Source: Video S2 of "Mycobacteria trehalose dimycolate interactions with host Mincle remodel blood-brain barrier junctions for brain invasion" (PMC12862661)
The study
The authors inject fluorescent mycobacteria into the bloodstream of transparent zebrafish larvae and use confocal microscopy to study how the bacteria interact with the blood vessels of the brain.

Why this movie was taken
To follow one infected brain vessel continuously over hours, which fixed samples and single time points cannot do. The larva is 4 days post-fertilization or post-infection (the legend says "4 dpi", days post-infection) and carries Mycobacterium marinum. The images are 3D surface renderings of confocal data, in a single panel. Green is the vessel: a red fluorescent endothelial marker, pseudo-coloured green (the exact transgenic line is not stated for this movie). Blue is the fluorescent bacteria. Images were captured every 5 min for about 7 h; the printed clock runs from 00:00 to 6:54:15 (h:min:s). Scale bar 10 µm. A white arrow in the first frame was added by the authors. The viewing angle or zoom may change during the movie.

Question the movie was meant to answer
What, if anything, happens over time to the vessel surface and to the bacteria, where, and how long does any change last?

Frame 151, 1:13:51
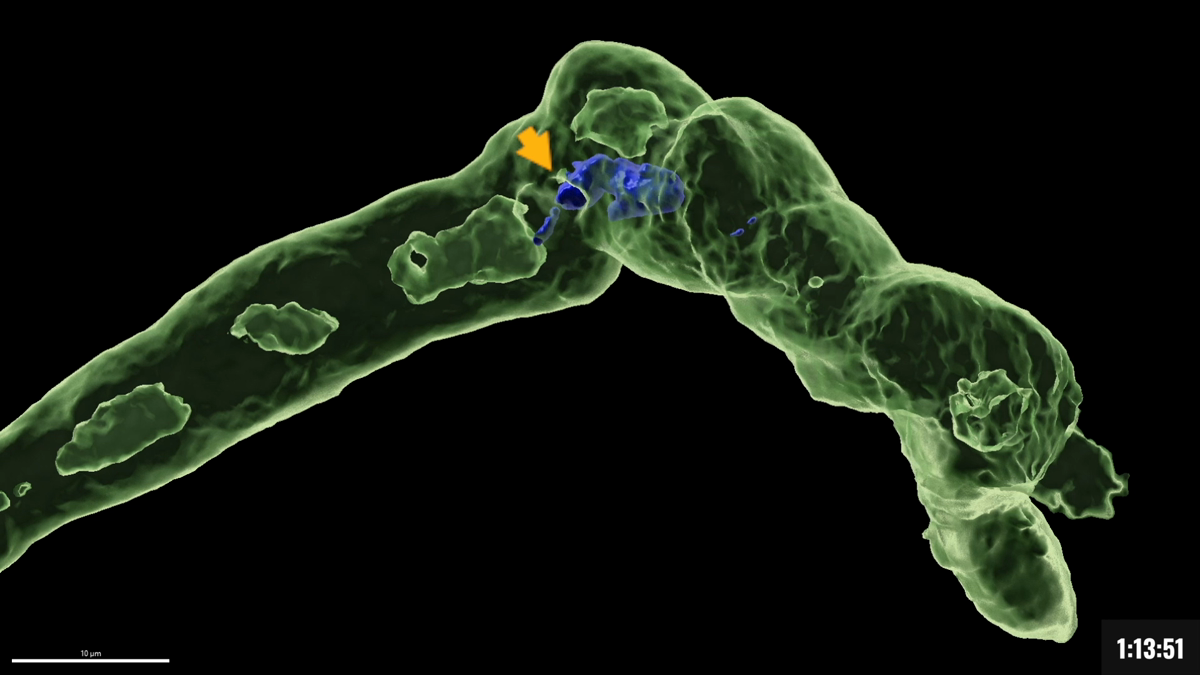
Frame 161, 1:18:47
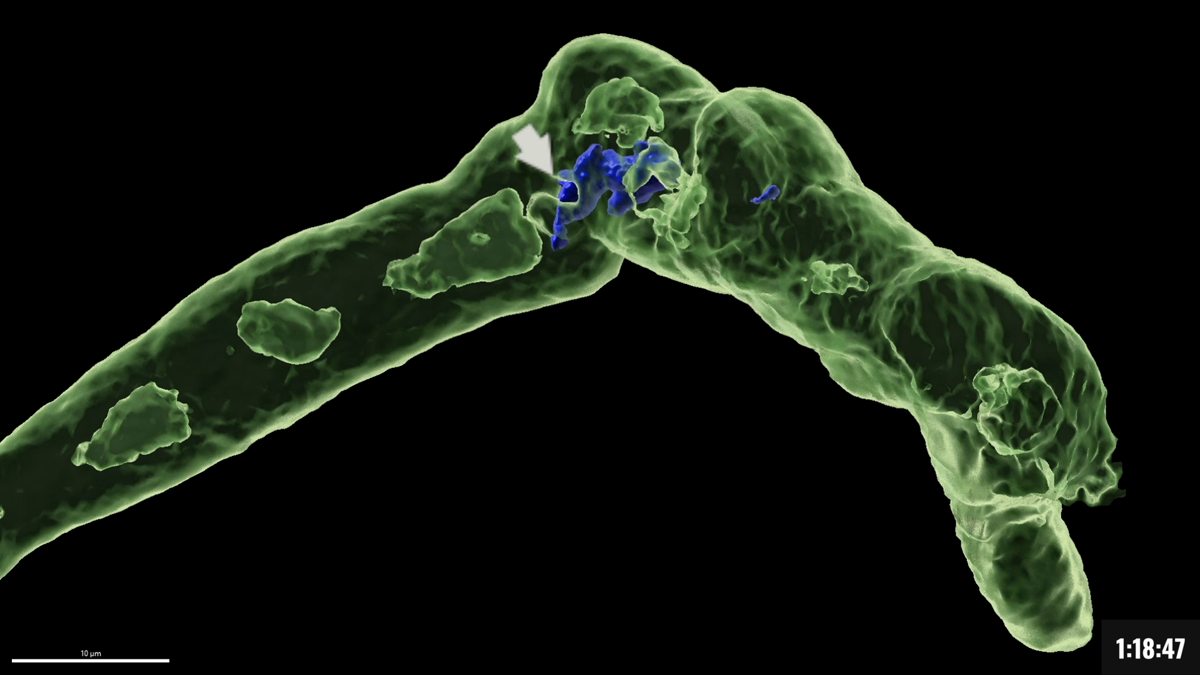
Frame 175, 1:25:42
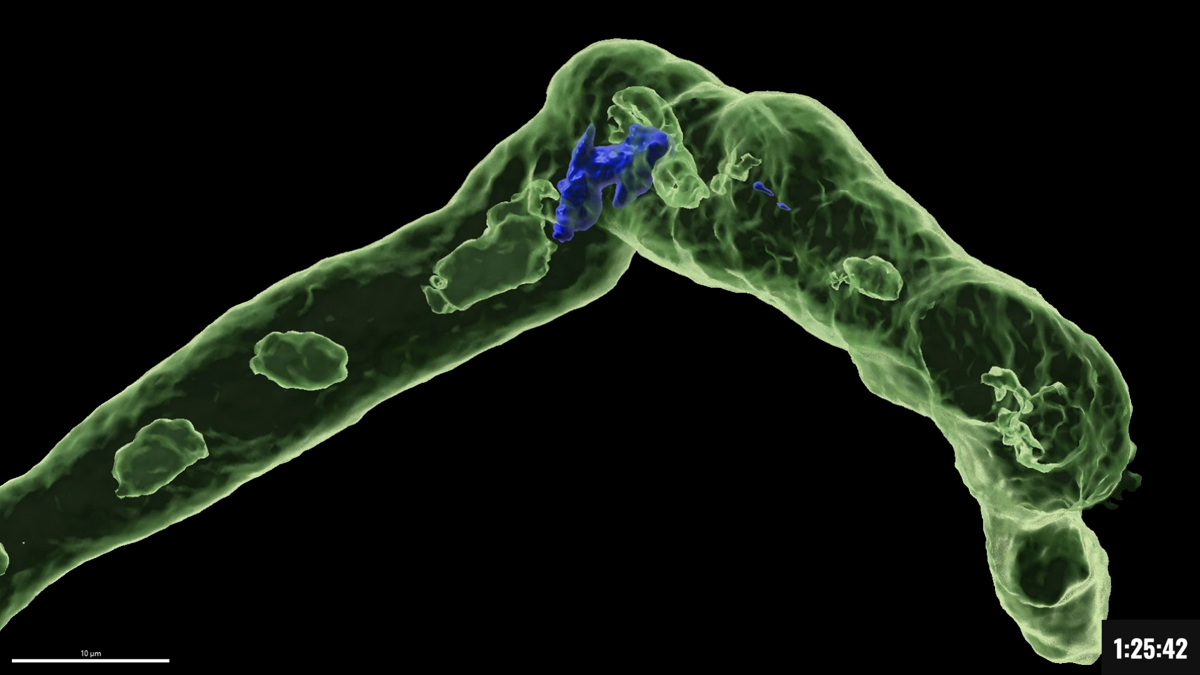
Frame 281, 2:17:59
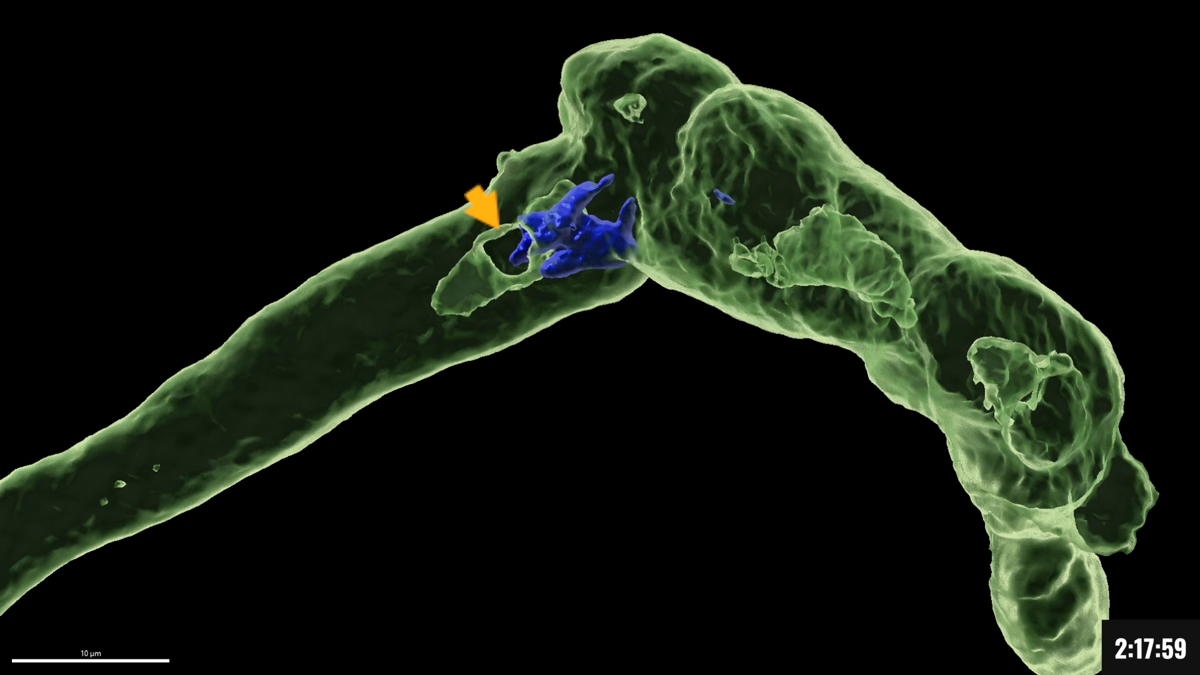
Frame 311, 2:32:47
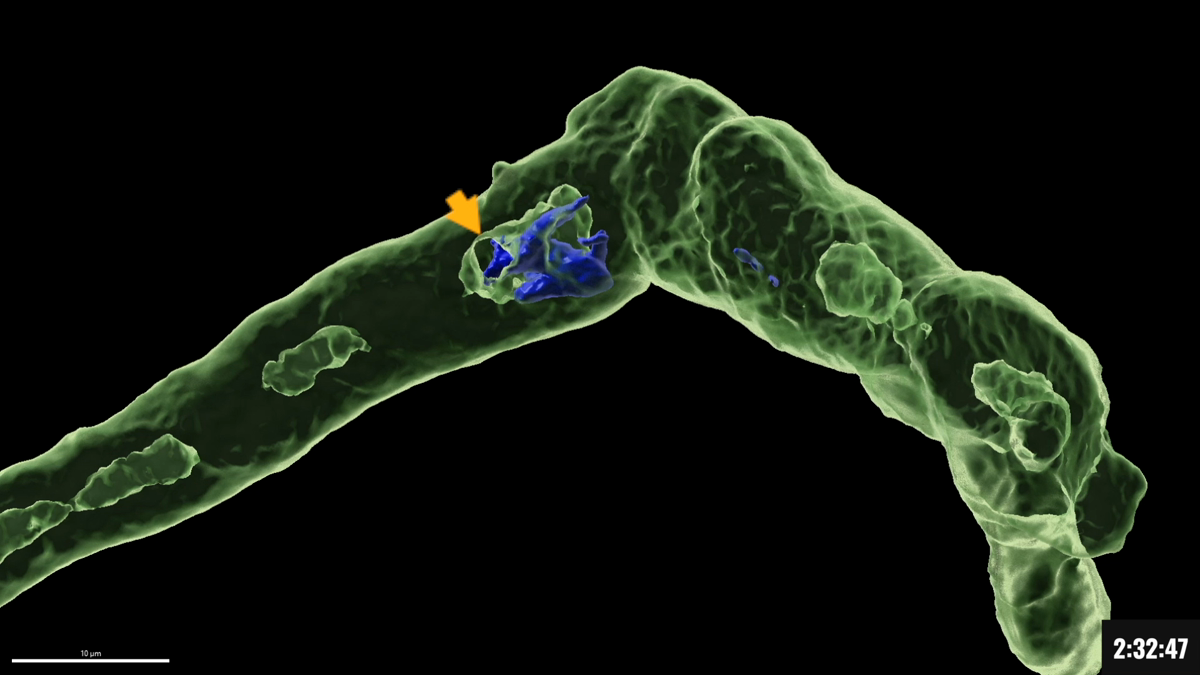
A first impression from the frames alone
Endothelium beside one microcolony opens and closes repeatedly for nearly seven hours. Seen in frames: marker-rimmed gaps of about 1-4 µm recur in roughly ten rounds beside the same cluster. Most last 10-25 min, and the longest, changing shape, lasts about 45 min (3:22-4:06). Closed time points separate them (for example 2:10, 4:55, 5:31). Inference: this looks like repeated local yielding and resealing rather than one rupture. Actin-driven closure of small endothelial tunnels within minutes is known in other systems, which makes the speed plausible. Alternatives are membrane cups attempting engulfment, or an inner luminal surface crossing the rendering threshold. No bacteria are clearly outside the vessel, so the gaps are not shown to be exit routes.

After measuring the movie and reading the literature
Vessel wall beside bacteria repeatedly opens and reseals
In one fish brain blood vessel, small openings come and go for nearly seven hours beside a single clump of bacteria; this is the result the paper itself filmed, counted and published from this movie.

The decisive tests could not be run: there are no raw slices to re-threshold, no leak tracer or junction marker in this vessel, and no uninfected time-lapse. So no single hole is proven to pass through the wall, and everything below concerns one vessel, one colony and one movie.

Within that limit, the observation is real. The movie is 85 time points about five minutes apart. Beside the bacterial cluster, bright-rimmed holes appear, change shape and vanish, separated by closed or nearly closed time points. The authors' arrows form 9 blocks, close to the reader's 'roughly ten rounds'; the longest continuous shape-changing one spans 11 time points, 49-55 min. A blind hole detector fired near bacteria at 31 of 55 arrowed and 3 of 29 unarrowed time points. It found 37 holes near bacteria and 5 farther, although the far region is ten times larger; with a stricter, wholly green rim the counts are 12 and 5.

Some results weaken this. The detector misses 24 of 55 arrowed points. A shift test that respects serial correlation gives p=0.012, but the next-best alignment is almost as good (30 against 31), so timing is only weakly confirmed. A few holes lie 5-10 µm from bacteria, and rimmed islands flicker elsewhere. Rendering threshold therefore probably contributes to some brief events, and could be worse where bacteria alter the signal.

The best explanation remains local opening and resealing of the endothelium. An opaque rendering of the same recording is intact at 1:00 and 2:10 and open at 1:35 and 3:45, with bacteria showing or protruding; small pits remain at 3:20 and 4:25. The paper's other samples support gaps generally: with killed bacteria 16 of 16 infected and 0 of 16 uninfected vessels had gaps, beads leak at colonies and bacilli sit between cells, and 9 of 15 gaps had a complete ZO-1 ring. Cause and route in this particular vessel are inferred from those samples. The reader's claim that the gaps are not exit routes is contradicted by Fig. 4D-E.

None of it is new. The paper reports from this movie that 27 gaps formed and closed in 7 h, 63% within 5 min and one lasting 55 min, and plots the durations. It reuses them as the wild-type comparison for a pknD mutant, 11.5 against 45.8 min, and suggests F-actin speeds closure. The nearest outside paper opened reports lytic perforations by group B Streptococcus in the same fish vessels. What is left is an emphasis, recurrence at one site, already implicit in the published count. I score it low: real, and already reported.

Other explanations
(1) Surface-rendering threshold flicker: about 15% as the main cause, and probably contributing to some single-sample events. For: by the paper's count most gaps last one sample; rimmed islands flicker all along the vessel; 5 of 17 strictly rimmed holes lie beyond 2 µm from bacteria. Against: about 24- to 74-fold enrichment by area at the bacteria; islands on the straight arm at 1:00 are not openings in the opaque view (inference that they are internal); matched-threshold static comparisons show gaps only in infected vessels. Bacteria could still lower local signal or contrast, which would also give enrichment. (2) Engulfing membrane cups, about 2%. Against: protrusion in Fig. 4D-E; only 2 of 39 vessels had bacteria inside endothelial cells (Fig. 2I). (3) Transcellular tunnels, about 2%. Against: 12 of 15 static gaps had complete or incomplete ZO-1 rings; 3 of 15 had none. (4) Lysis, about 1%. Against: resealing within minutes and the paper's exclusion of endothelial damage.

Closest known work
PMC12862661 (source; opened): same movie, same events, counted and timed; nothing of substance is left as new, only the explicit emphasis that gaps recur at one colony over hours. PMC12244714 (opened at passages): group B Streptococcus microcolonies in zebrafish brain vessels, perforations averaging 6 µm with bead leak; attributed to lysis, no resealing in the passages read. PMC12431238 (opened at passages): same host and bacteria; transient occlusions and detachment, not wall gaps. PMC5490010 and PMC10959525 (abstracts only, from search): toxin-induced endothelial tunnels, a transcellular route.

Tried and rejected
Looser hole detector rejected: folds between bacterial lobes set it off in visibly closed frames. Looking for pure black inside holes was uninformative, because the wall behind is dark green. First arrow census, sampled mid-hold, missed arrows that vanish during a hold and was redone. Fisher p on arrow timing downgraded after the circular-shift test (p=0.012, next-best alignment 30 against 31). Reproducing the 27 events one by one was not attempted: several gaps coexist and the detector catches only 31 of 55 arrowed points.

